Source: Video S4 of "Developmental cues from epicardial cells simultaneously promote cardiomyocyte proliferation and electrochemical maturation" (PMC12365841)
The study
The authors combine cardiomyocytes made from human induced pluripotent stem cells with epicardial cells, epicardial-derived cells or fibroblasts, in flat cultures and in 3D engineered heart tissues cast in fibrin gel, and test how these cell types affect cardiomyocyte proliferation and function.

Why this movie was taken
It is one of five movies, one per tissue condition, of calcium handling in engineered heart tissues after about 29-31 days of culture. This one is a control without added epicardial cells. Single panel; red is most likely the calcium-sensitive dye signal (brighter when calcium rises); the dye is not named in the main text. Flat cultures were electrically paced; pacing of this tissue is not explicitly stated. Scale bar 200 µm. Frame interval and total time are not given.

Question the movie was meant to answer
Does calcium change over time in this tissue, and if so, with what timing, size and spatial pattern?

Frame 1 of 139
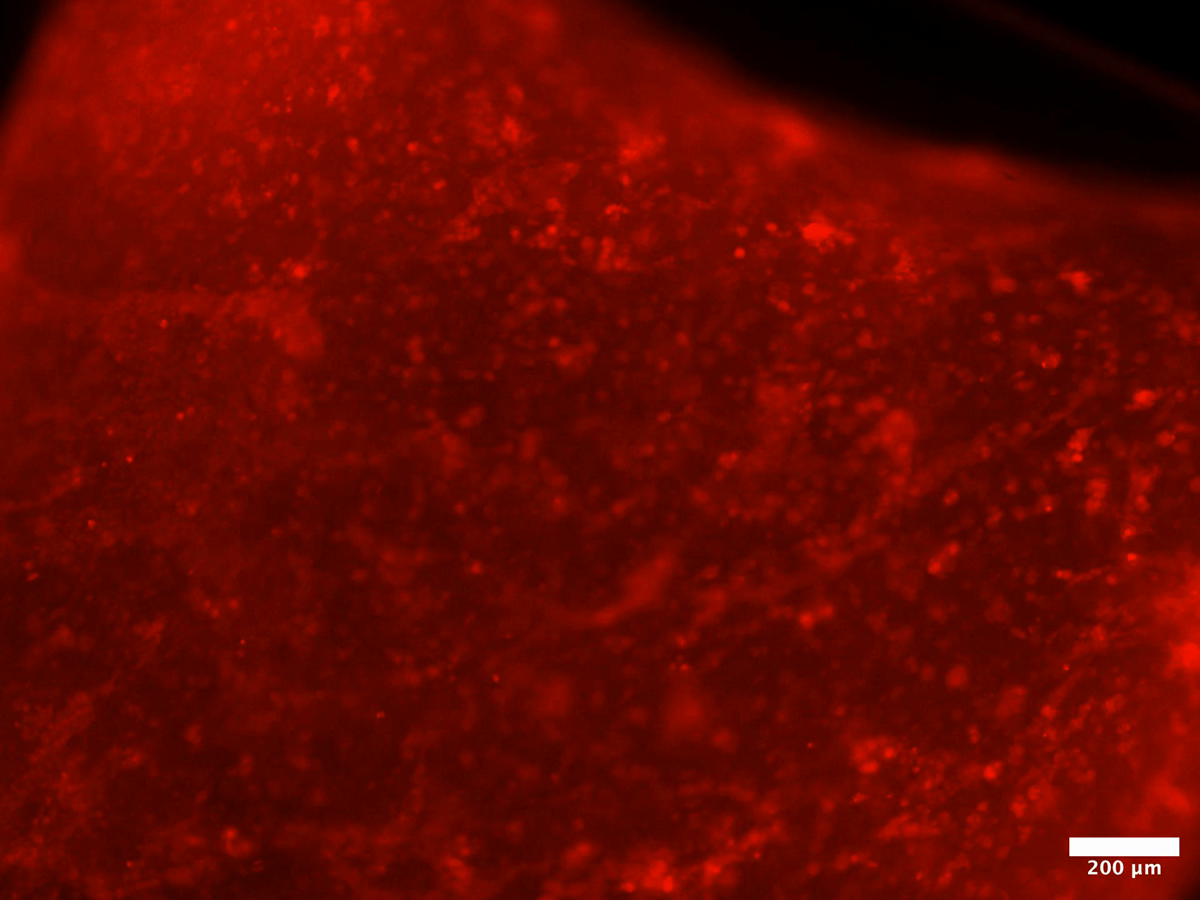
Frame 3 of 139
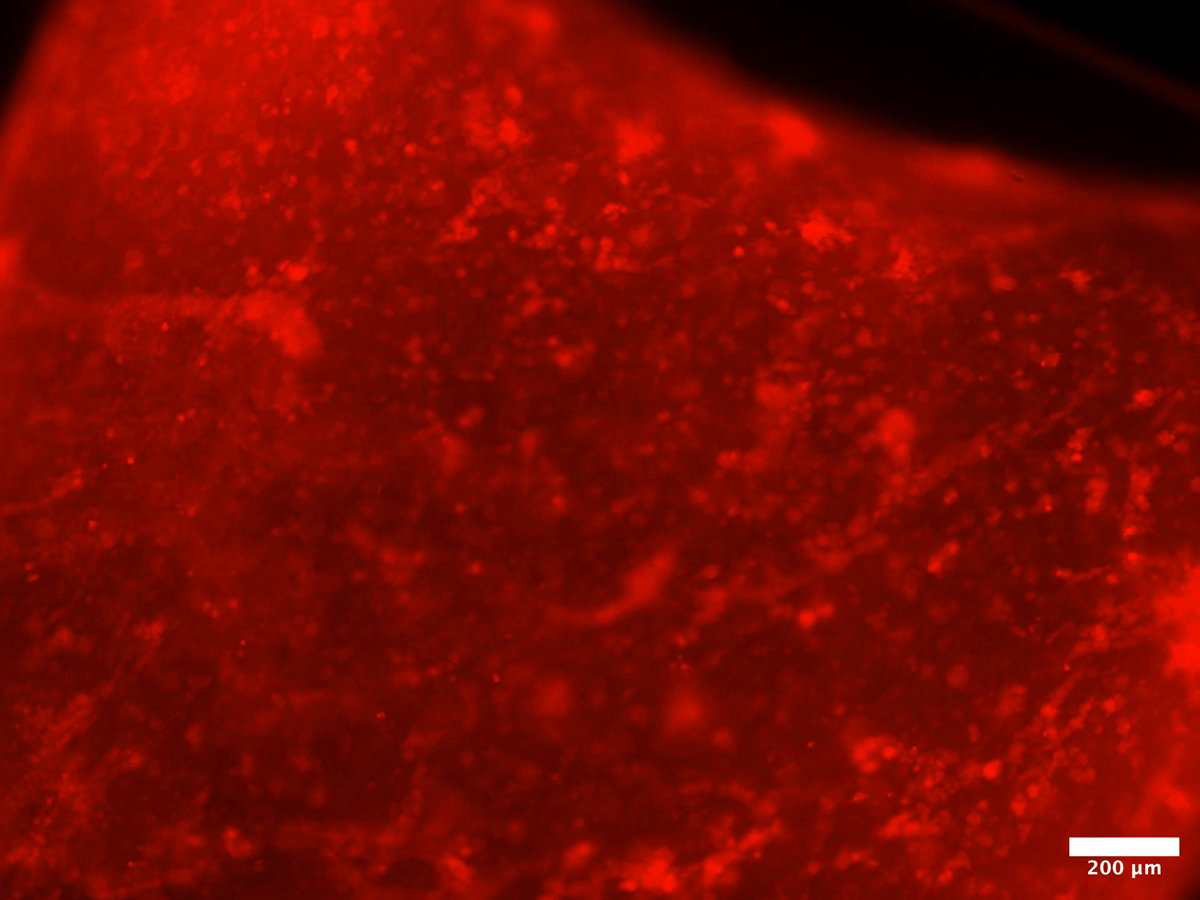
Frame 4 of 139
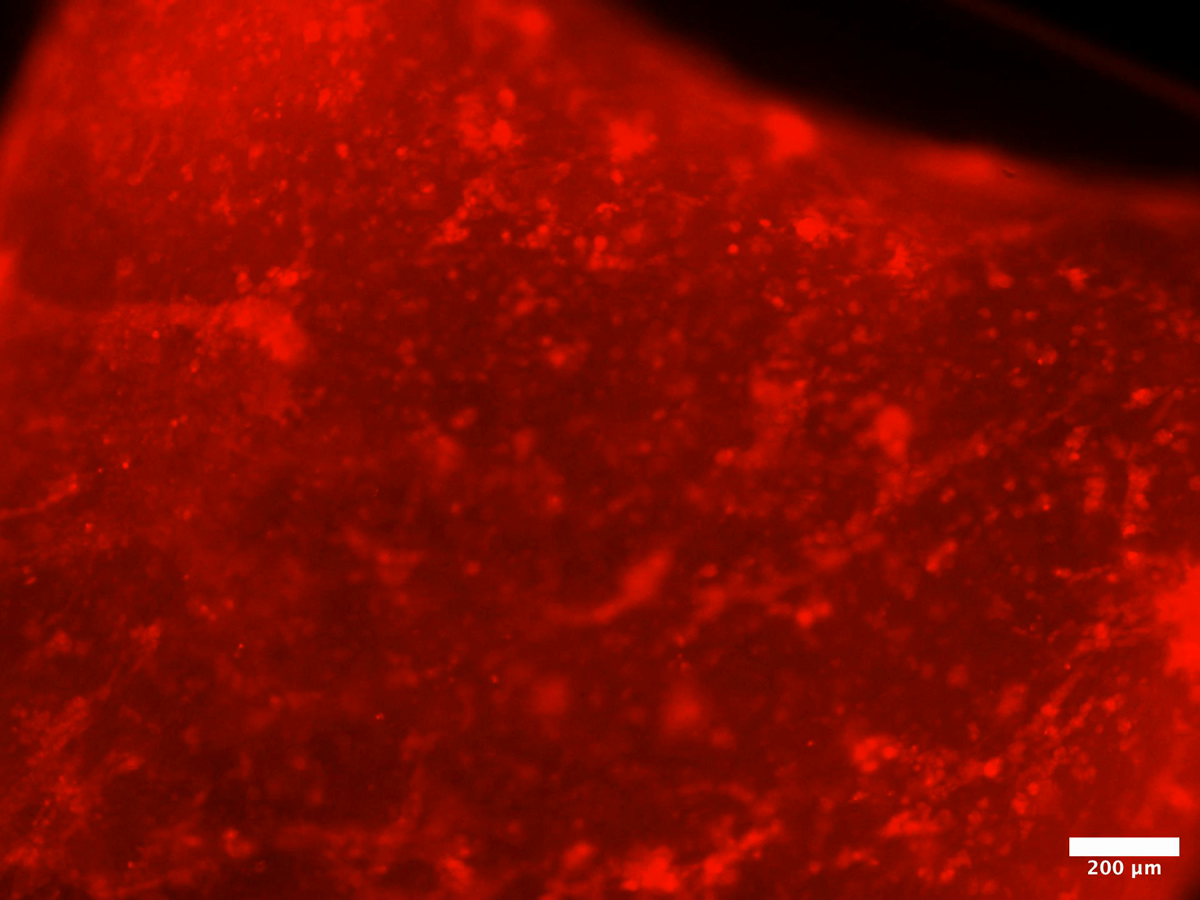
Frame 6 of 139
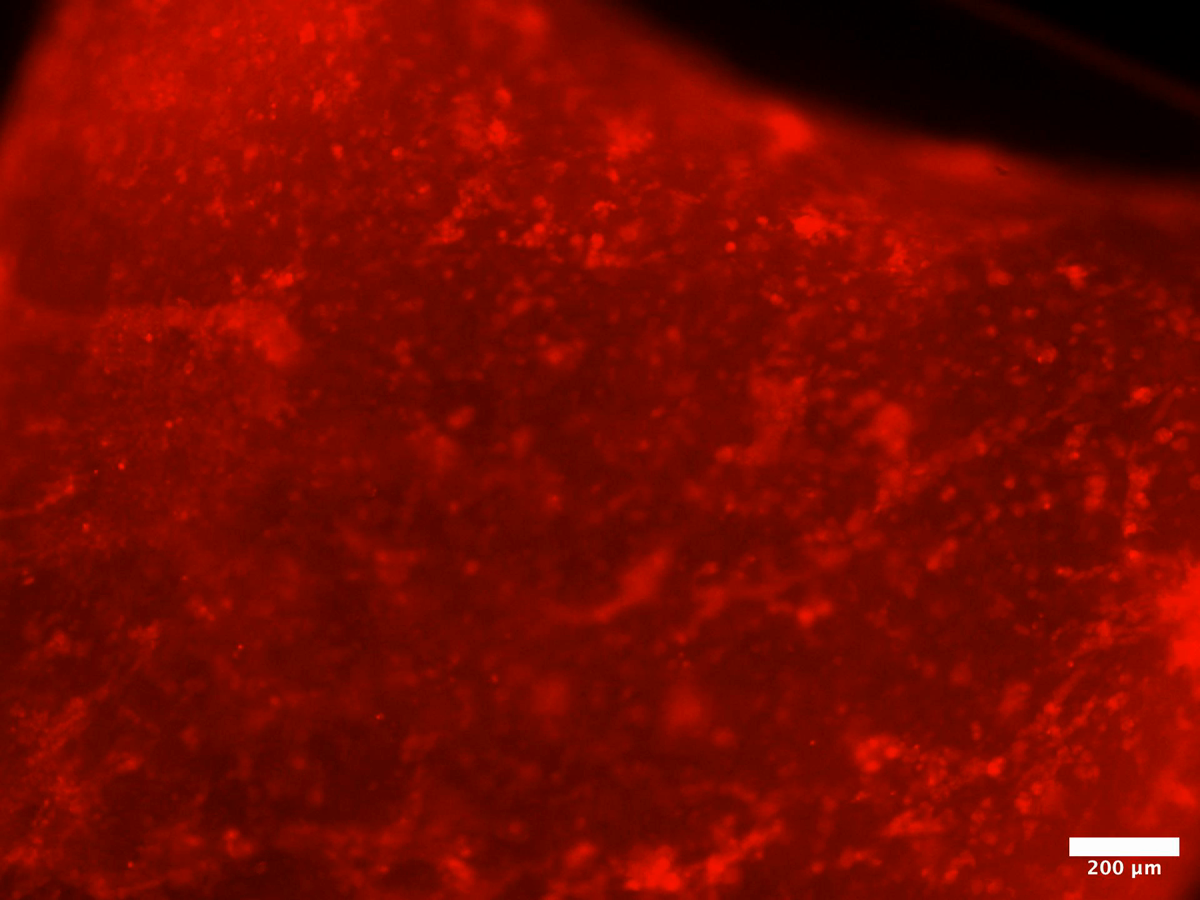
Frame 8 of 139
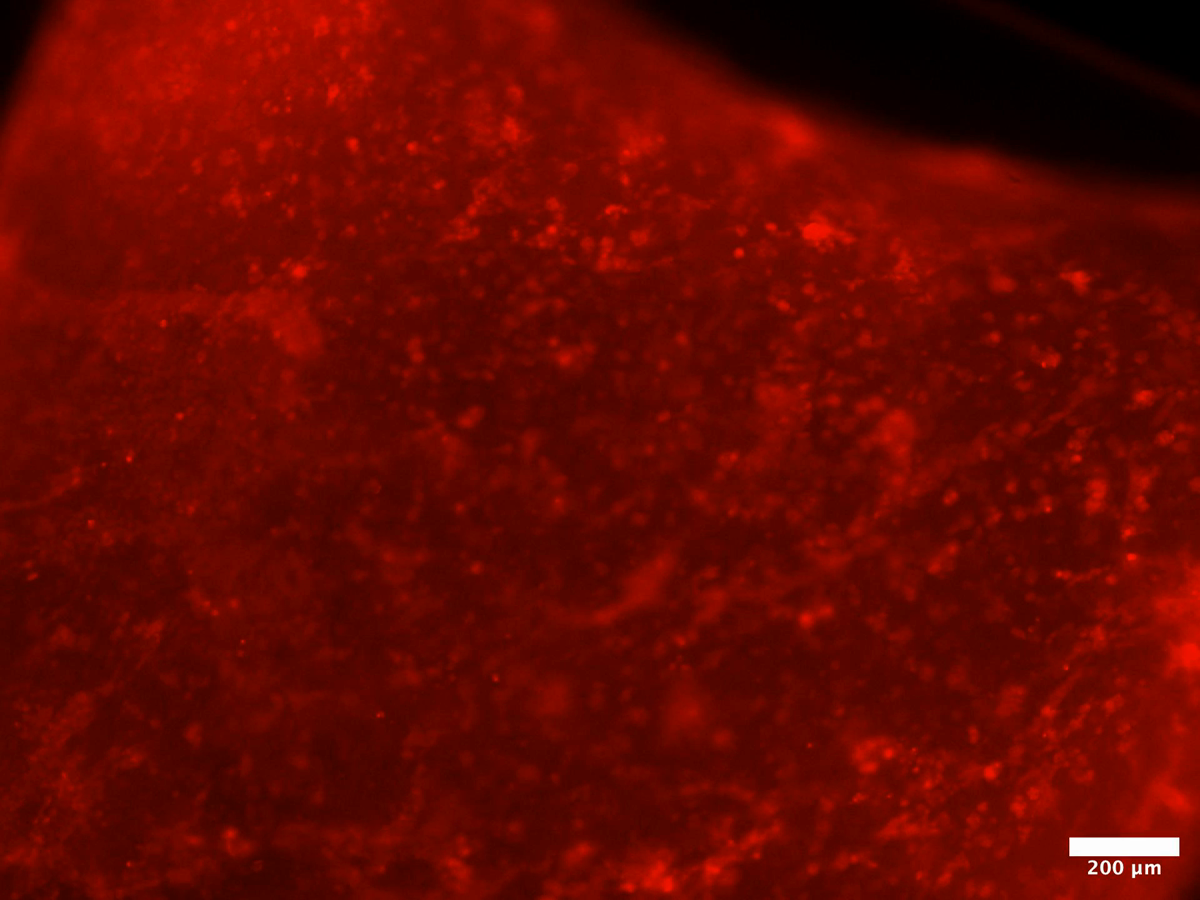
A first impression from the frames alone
Some cells hold calcium high for several beats and then recover, independently of the shared beat. Seen: individual cells brighten, stay bright through complete tissue-wide transients, and dim again at different times while the beat does not change. The thin strand right of center lights around frames 18-40 and again from about 134; the cell just right of the left cluster lights around 43-60 and again at 139. Return to near baseline, and repetition at some sites, argue against simple death or dye trapping. Known: fibroblast-like cells and iPSC cardiomyocytes can both release calcium through IP3 receptors. Inference: a second, poorly coupled population lives in a nominally cardiomyocyte-only tissue, either residual non-myocytes or uncoupled cardiomyocytes. This bears on how clean the no-epicardial control is.

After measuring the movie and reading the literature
Some cells hold calcium high across several heartbeats
In one paced lab-grown heart tissue, scattered cells raise their calcium signal for about three seconds, through several shared beats, and then recover at their own times; which kind of cell does this, and why, was not tested.

What cannot be settled here comes first: nothing stains, blocks or controls for the cells in question, so their type and mechanism are untested, and each condition has one movie.

What is seen is clear. The tissue beats once per second for twenty seconds. On top of this, single cells brighten, stay bright through several beats, and fade back at their own times. The first reader's examples hold: the strand foot is bright at the troughs of frames 22-36 and again at 139, and the cell right of the left cluster at 43-56 and again at 139. A blind count gives 137 complete pulses against 53 in the inverted movie, and 24 against 3 large ones; 21 sites repeat. Of the 137, 99 last at least two beats; the median is 2.9 s. The inverted count warns that weak single events are not secure.

One correction: cells are not always independent of each other. The strand foot and a neighbouring round cell light together twice, although grouping across the field is not significant.

The long form repeats in the other cardiomyocyte-only control (83 of 100 events). Both epicardial tissues have mostly short pulses (12 of 97 and 14 of 48 last two beats), and the fibroblast tri-culture has none above 12% although small injected pulses were recovered there.

The reader inferred a second, poorly coupled population, either residual non-myocytes or uncoupled cardiomyocytes. Poor coupling to the beat fits. At rest only 18 of 137 sites beat in phase with the tissue, no more than chance, although a few clearly beat and the measure is biased by surround subtraction. Identity stays open. The paper's 1-4% troponin-negative cells and the strand shape favour non-myocytes; the silent tri-culture, which contains stained fibroblasts, speaks against a simple fibroblast account. Sparse, unaligned tissue favours isolated cardiomyocytes; similar connexin-43 gene expression does not. IP3 receptors were not tested.

The paper analyses three regions per video and plots an averaged beat; Figures 6, 7, S6 and S7 and the passages read do not show these events. The nearest paper opened, PMC9652790, describes spontaneous oscillations in isolated cardiac stromal cells at a far slower rhythm. What remains new is the few-second plateau in a paced tissue and the width difference between conditions. The latter is a lead; replicate tissues stained at the same sites would decide it.

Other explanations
1. Motion or focus, about 5% as the main cause: it would not give recoverable steps of several beats after beat averaging and tracking, but adds beat-scale modulation. Moving objects do give false steps in S1 and S3; masked or rejected.

2. Debris or cells moving into focus, under 5%: outlines return at the same place.

3. Dying cells, dye or light stress, about 15%, overlapping with stressed myocytes: one-way sites fit; recovery and repeats argue against it as the general cause. No reference dye to exclude it.

4. Residual non-myocytes. For: 1-4% cTnT-negative undifferentiated cells come with the differentiation (Figure 5 text, shown with), input at least 95% cTnT, strand-like shape, no in-phase beat excess. Against: the tri-culture contains TE7-positive fibroblasts (Figure S6A) yet shows 0 pulses above 12%; published stromal oscillations are much slower; hundreds of active sites are many for such a minority, though the total cell number in view was not counted.

5. Poorly coupled cardiomyocytes. For: CM tissues are uncompacted with sparse, unaligned cells (Figures 6B-C, S7A and S7C). Against: GJA1 expression in CM is not marked as different from tri-culture (Figure S7E), and the sites show no in-phase beat excess.

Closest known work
Nearest, opened: PMC9652790. Human cardiac stromal cells show spontaneous IP3-receptor and store-operated calcium oscillations, 56% of control cells. Same: spontaneous slow calcium events in cardiac cells that are not beating muscle. Differs: isolated primary cells, about 0.002-0.004 Hz, no beating tissue.
PMC7646077, opened: W8B2+ human cardiac stem cells, events 40-90 s wide, NCX and IP3 stores. Same kind; differs in time scale and cell type.
PMC7284308 and PMC10828555, opened by keyword: CM/fibroblast tissues; no slow single-cell events in the passages read.
PMC4653679 and PMC7434870, abstracts only: mesothelial oscillations; IP3 receptors in RYR2-null iPSC cardiomyocytes.
Left as new: about 3 s off-beat plateaus in a paced, nominally cardiomyocyte-only tissue, and the width difference between the movies.

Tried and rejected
Range maps alone: they also flag drifting objects. First event counter: looser, and out of memory. Tracked beat test: stopped after nine sites, mixed phases; repeated on all sites with an unclear answer. Field-wide neighbour synchrony: not significant. 'Strand top' box: followed a moving neighbour, not used. Concern that tri-culture was just insensitive: small injected pulses were recovered better there than in the main movie. One recalled paper id was unrelated.

